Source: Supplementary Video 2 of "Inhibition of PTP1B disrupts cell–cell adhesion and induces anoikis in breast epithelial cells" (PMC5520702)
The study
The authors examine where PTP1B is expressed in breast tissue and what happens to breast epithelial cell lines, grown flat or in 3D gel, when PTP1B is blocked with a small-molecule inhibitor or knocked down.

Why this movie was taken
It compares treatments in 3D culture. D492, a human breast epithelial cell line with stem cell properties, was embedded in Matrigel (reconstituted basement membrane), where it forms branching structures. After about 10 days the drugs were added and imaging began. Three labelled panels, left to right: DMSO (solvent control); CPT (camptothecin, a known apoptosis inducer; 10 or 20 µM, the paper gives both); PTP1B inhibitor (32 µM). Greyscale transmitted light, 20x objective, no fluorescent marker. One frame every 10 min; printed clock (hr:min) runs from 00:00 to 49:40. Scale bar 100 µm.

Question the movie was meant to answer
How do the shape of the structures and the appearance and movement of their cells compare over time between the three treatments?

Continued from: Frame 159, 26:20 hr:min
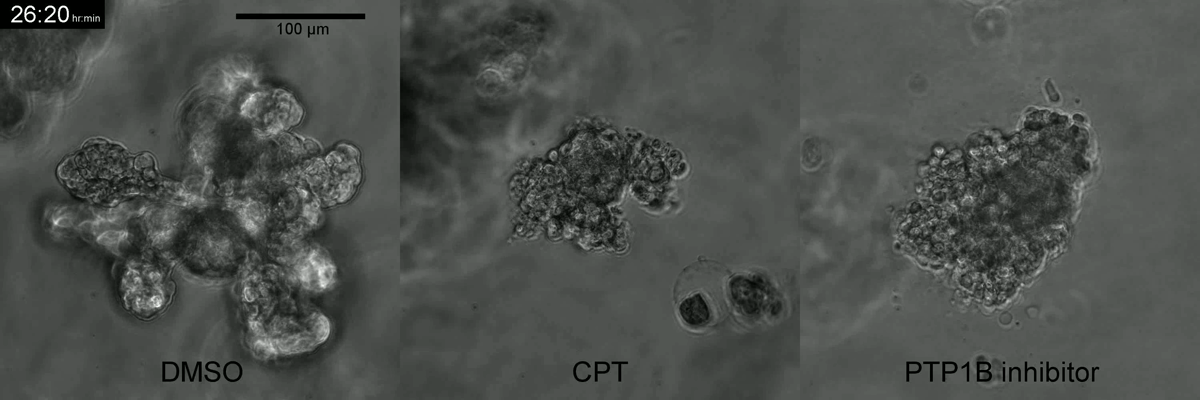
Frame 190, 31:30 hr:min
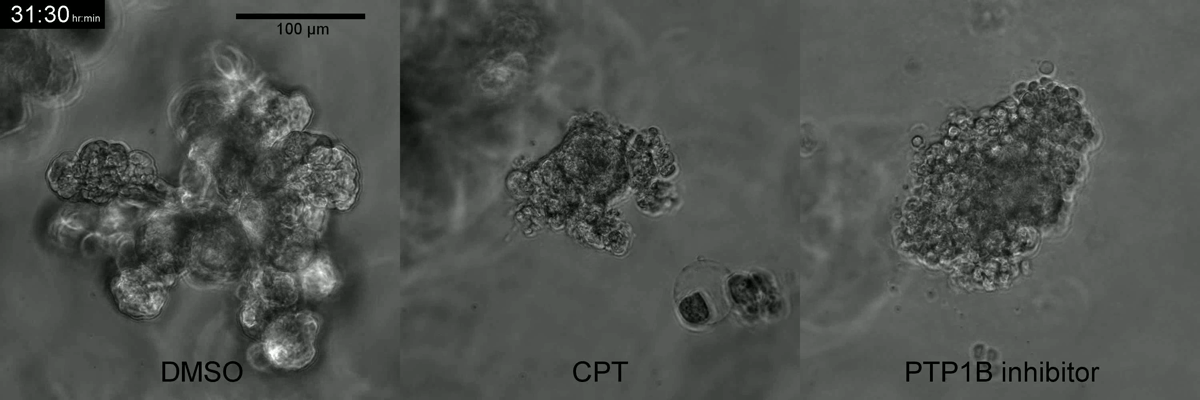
The DMSO epithelium is pinching its lower bud in two. Between about 27:10 and 29:00 a cleft cuts in above the foot, and by 31:30 the foot's cells have gathered into a rounded lobe that overlaps the bud only narrowly. Actomyosin tension and junction remodelling probably reshape it, as in earlier splits, although rotation could add to the separation. The flank bud opposite the stretched ball also broadens from about 28:00, by cells moving in, growth or turning. The cells now shift at only about half the speed of the first day, perhaps as they crowd or exhaust the medium, so slowing alone does not mark drug injury.

The camptothecin-treated mass stays ragged while its bodies become smaller and less distinct, its outer lobe shortens slightly and fine projections mark its lower flank. Shrinkage and fragmentation of apoptotic cells would fit, but a focus change could also blur cell outlines.

The inhibitor-treated mass spreads slightly further, by about 5% in area, while beads surround the upper lobe more completely. The rod is gone by 28:00, and a rounded body about 10 µm wide then remains beside the tip, possibly a shed cell, a bleb or the same debris turned. Neither treated structure rebuilds a bud.

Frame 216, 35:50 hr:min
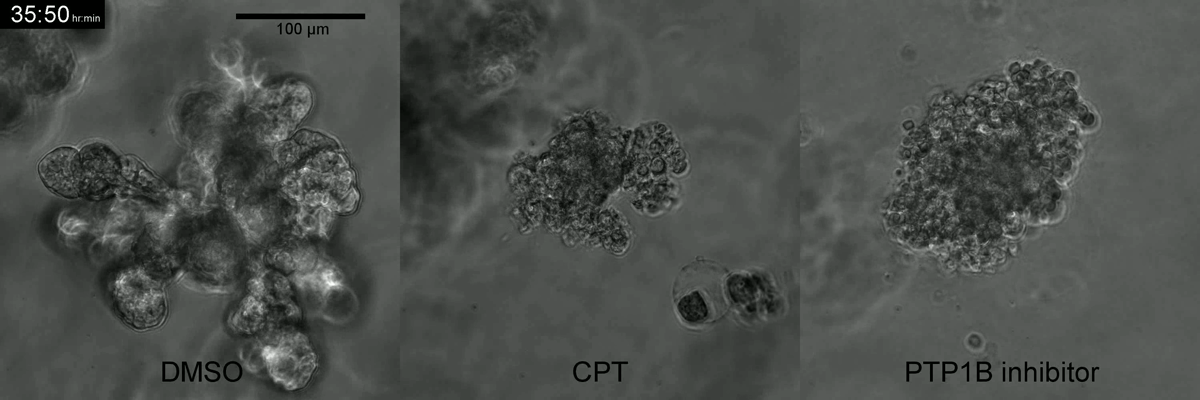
The DMSO epithelium is extending buds while repairing a split it had just made. Its flank ball changes from a bumpy cluster into a smooth, rounded end lobe on a narrower neck, and the lower flank bud lengthens into a club, mostly after 33:40. Meanwhile the inner part of the lower bud broadens until, by about 35:10, it meets the foot again, so the pinching at 31:30 was not a lasting separation. Living cells probably migrate collectively while renewing junctions, though rotation could contribute.

The camptothecin-treated mass does not rebuild buds. One beaded lobe spreads slightly outward and its bodies separate more distinctly, so loosening continues, with no further overall shrinkage.

The inhibitor-treated mass shifts as a whole by roughly 15 µm, which suggests passive drift rather than migration because most surface beads keep their arrangement. The beads also move slightly farther apart, so the mass gains about another 5% in area, consistent with loosening or cell swelling. The pale body beside its tip fades by 34:20, probably from defocus or drift. A rounded cell on the opposite flank protrudes further from then on, possibly beginning to detach.

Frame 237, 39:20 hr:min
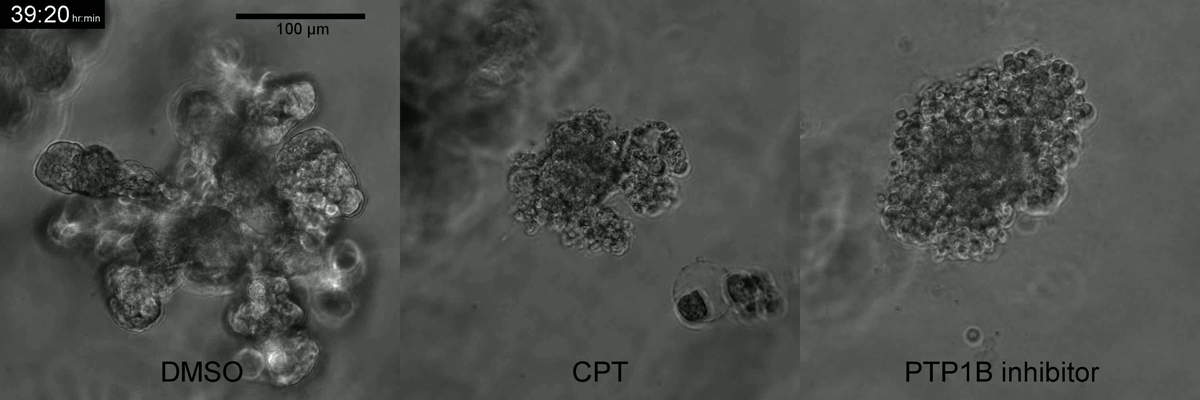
The DMSO epithelium still reshapes its buds, and a second rounded body joins one already seen on its lower flank. One smooth, round form was visible there at 35:50; a second, about 25 µm wide, emerges faintly from about 37:40 and is distinct by 39:20. Both have unbroken rims and featureless centres and lie out of focus. They could be the ends of a forking bud, but swollen cells, fluid-filled blisters or hidden lobes rotating into view are as likely, because no stalk joining them is visible. The opposite flank's ball and neck merge into a smoother, thicker club, while the lower bud's inner part shortens and broadens. Rounded bodies collect along the upper flank bud's edge; these may be bulging or extruding cells, and one cannot tell whether any are dying.

The camptothecin-treated mass barely changes: its bodies shift slightly, but no lobe re-forms, so its coordinated movement appears lost.

The inhibitor-treated mass drifts slightly as a whole, still beaded and similar in size. The protruding flank cell remains attached, so detachment is not confirmed. A smoother bulge on the lower margin could be a large bleb or swollen cell.

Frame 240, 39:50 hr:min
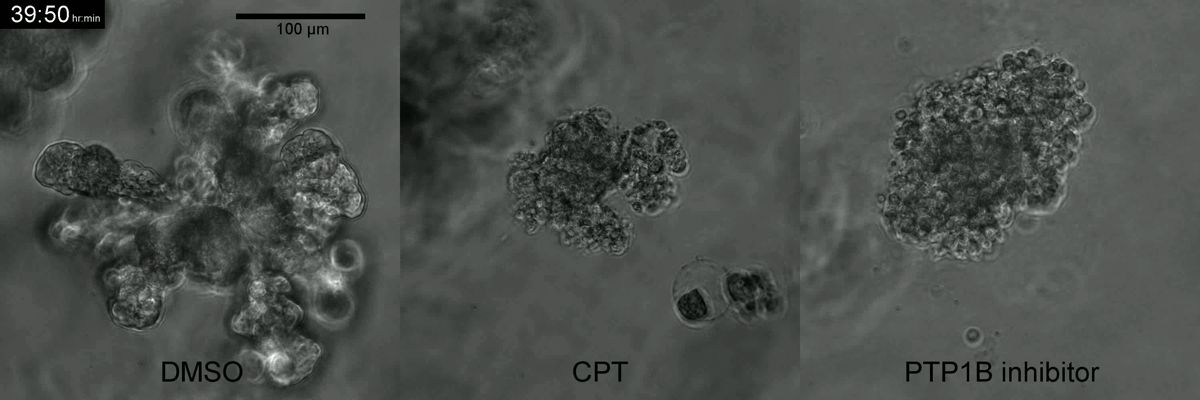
The DMSO epithelium is still moving cells within its buds, a pace of change that neither drug-treated structure shows over the same half hour. In its upper flank bud, the rounded bodies along the edge become less distinct without visible detachment, while a crease begins to set off a cap of cells at the outer end. This fits bulging cells being drawn back in as junctional tension shifts, and gives no support to extrusion, though the cells could also have left the focal plane. The foot of the lower bud becomes slightly more angular. Both ends of the possible fork persist but remain out of focus, so branching is still unconfirmed.

The camptothecin-treated mass keeps its ragged lobes. The inhibitor-treated mass keeps its beaded border, and the smooth bulge on its lower margin holds its shape throughout. Active blebs usually retract within minutes, so a swollen cell or a stalled bleb with little cortical contractility is more likely. That stillness suggests lost contractile activity, but does not by itself prove death.

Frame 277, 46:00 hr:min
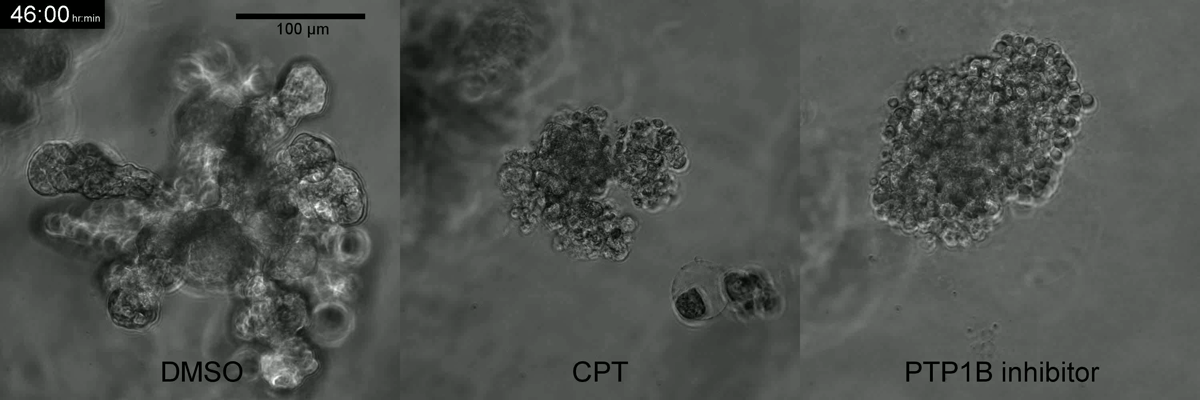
The DMSO epithelium is turning last interval's crease into a real boundary between lobes. In its upper flank bud, the cap of cells at the outer end becomes a separate rounded lobe as a notch cuts into the outer margin by about 41:50 and persists to 46:00. The neighbouring upper bud pushes farther into the gel, its end becoming a smooth, pear-shaped lobe on a narrower neck, mostly after 43:00. A tapered bud on the opposite flank also reaches about 5 µm farther outward. Local contraction probably shapes the necks and clefts while cells migrate collectively into the tips, though rotation could exaggerate the extension. The possible fork keeps both ends, still out of focus and unconfirmed.

The camptothecin-treated mass loosens slightly, its inner lobe spreading several micrometres as separate beads, with no bud re-forming. The inhibitor-treated mass drifts about 10 µm with its beaded form intact. Its flank cell is still attached, so gradual loosening without completed detachment remains the best reading there.

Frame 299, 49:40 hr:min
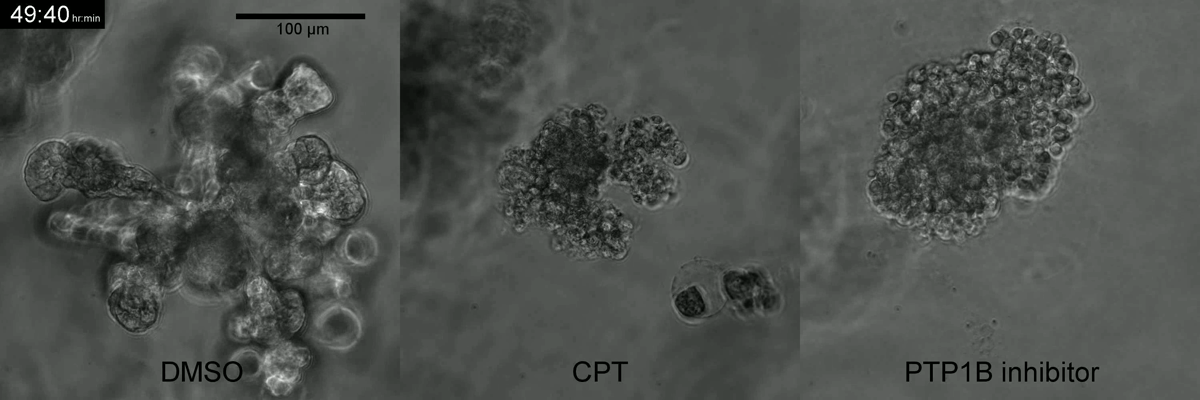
The DMSO epithelium is still sculpting its buds as the movie ends, though more slowly than in the first day. Its flank club, a thick rod at 46:00, regains a smooth, round end lobe behind a notch by about 47:10. The foot of the lower bud is a smooth oval by 47:50, then narrows and turns irregular again, and the cap on the upper flank bud becomes smaller and more sharply bounded, while the neighbouring pear-shaped end turns flat and angular. Such reversals fit continually renewed junctions and contractile tension, with some rotation possible. The supposed fork never comes into focus and stays unconfirmed.

The two treated masses barely change: both stay beaded, and the inhibitor-treated flank cell never visibly detaches.

Over the whole movie, the DMSO structure spread from about 200 to 270 µm across and nearly doubled its projected area, probably through migration and some growth. Both treated structures lost buds and coordinated movement. Each first shrank by about 15%, then spread again as its cells loosened: the inhibitor mass ends about a tenth larger than it began, the camptothecin mass near its starting size. The inhibitor acted within hours; camptothecin slowed its structure by about 12 hours and dissolved buds from about 19. Their similar end states suggest cell death, but without a death marker and with one structure each, this remains inference.

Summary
D492 structures hold their buds together through cell-cell junctions, matrix grip and, probably, actomyosin tension that is renewed as cells move. At 00:00 all three are cohesive and lobed. The DMSO epithelium remodels throughout: buds merge, split, pinch at necks and extend, and the structure spreads from roughly 200 to 270 µm across, nearly doubling its projected area by 49:40, probably through collective migration with some growth. Its cells keep a steady pace for about 20 hours, then slow progressively to around a third of it.

The inhibitor-treated epithelium diverges first. By 02:00–04:00 its cells move at about half the speed of the others; from about 02:10 surface cells round up and clefts fade. Most bud architecture is gone by 06:20, bud-scale movement has nearly stopped by 07:20, and the last clear bud is lost by 14:30. The mass compacts by about 15% in area until about 10:40, then spreads by about 30% as rounded cells move apart or swell.

The camptothecin-treated epithelium keeps pace with DMSO until about 10:00, then slows, and roughens after about 13:00. Its flank and lower lobes fuse into a ragged mass from 18:40, and its outer lobe breaks into small bodies by 26:20. Its central dome is still traceable then and fades over the following hours. This fits DNA damage that needs time to act.

Both treated structures end as beaded, almost static masses. Apoptosis is plausible in each, but no death marker confirms it.

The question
The movie answers the visible comparison clearly for these three structures, but only partly as a test of the treatments. DMSO cells stay motile and keep distinct, extending buds (14:30, 31:30, 49:40). Inhibitor-treated cells lose buds within hours (03:40) and become individually rounded in a granular mass that mainly drifts and turns as a whole (14:30 onward). Camptothecin-treated cells retain lobes at 14:30 but are ragged by 31:30, ending much like the inhibitor structure at 49:40. The appearance is shared; the timing is not. One structure per treatment, unequal starting shapes and focus changes limit generalisation. Late slowing in DMSO means that low movement alone is not evidence of drug injury. The movie cannot show that cells died, nor that PTP1B is the inhibitor's relevant target.

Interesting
First, the order of the drugs depends on culture form. Here inhibitor-treated cells slow and lose packing many hours before camptothecin-treated ones. In the paper's flat-culture movie the order is reversed: cells under camptothecin have largely rounded or detached by about 16 hours, while most inhibitor-treated cells round only after about 30. The inhibitor may therefore first disrupt something 3D structures depend on, such as junctions, matrix grip or contractility; fibroblasts lacking PTP1B contract more strongly (PMC4728310). General toxicity at 32 µM, or different starting states, could also explain it. Confidence in the order is moderate, in the mechanism low. Test it with E-cadherin, myosin and caspase reporters together, inhibitor washout and inducible PTP1B knockdown.

Second, a thin round shell persists around a compact body in the small separate camptothecin cluster. It appears as a pale sac when the cluster splits abruptly at 06:10 and is a smooth, rounded shell by about 12:40, hours before the main structure fails. It could be a fluid-filled bleb, or basement membrane lifted from retreating cells. The shell is certain, its identity is not. Stain laminin, collagen IV, plasma membrane and a dead-cell dye.

Third, DMSO buds repeatedly split and re-merge, so a new cleft need not be a committed branch. Confidence is moderate, because rotation could mimic this. Track labelled nuclei in 3D, count divisions with EdU, and inhibit myosin II to see whether clefts still form.

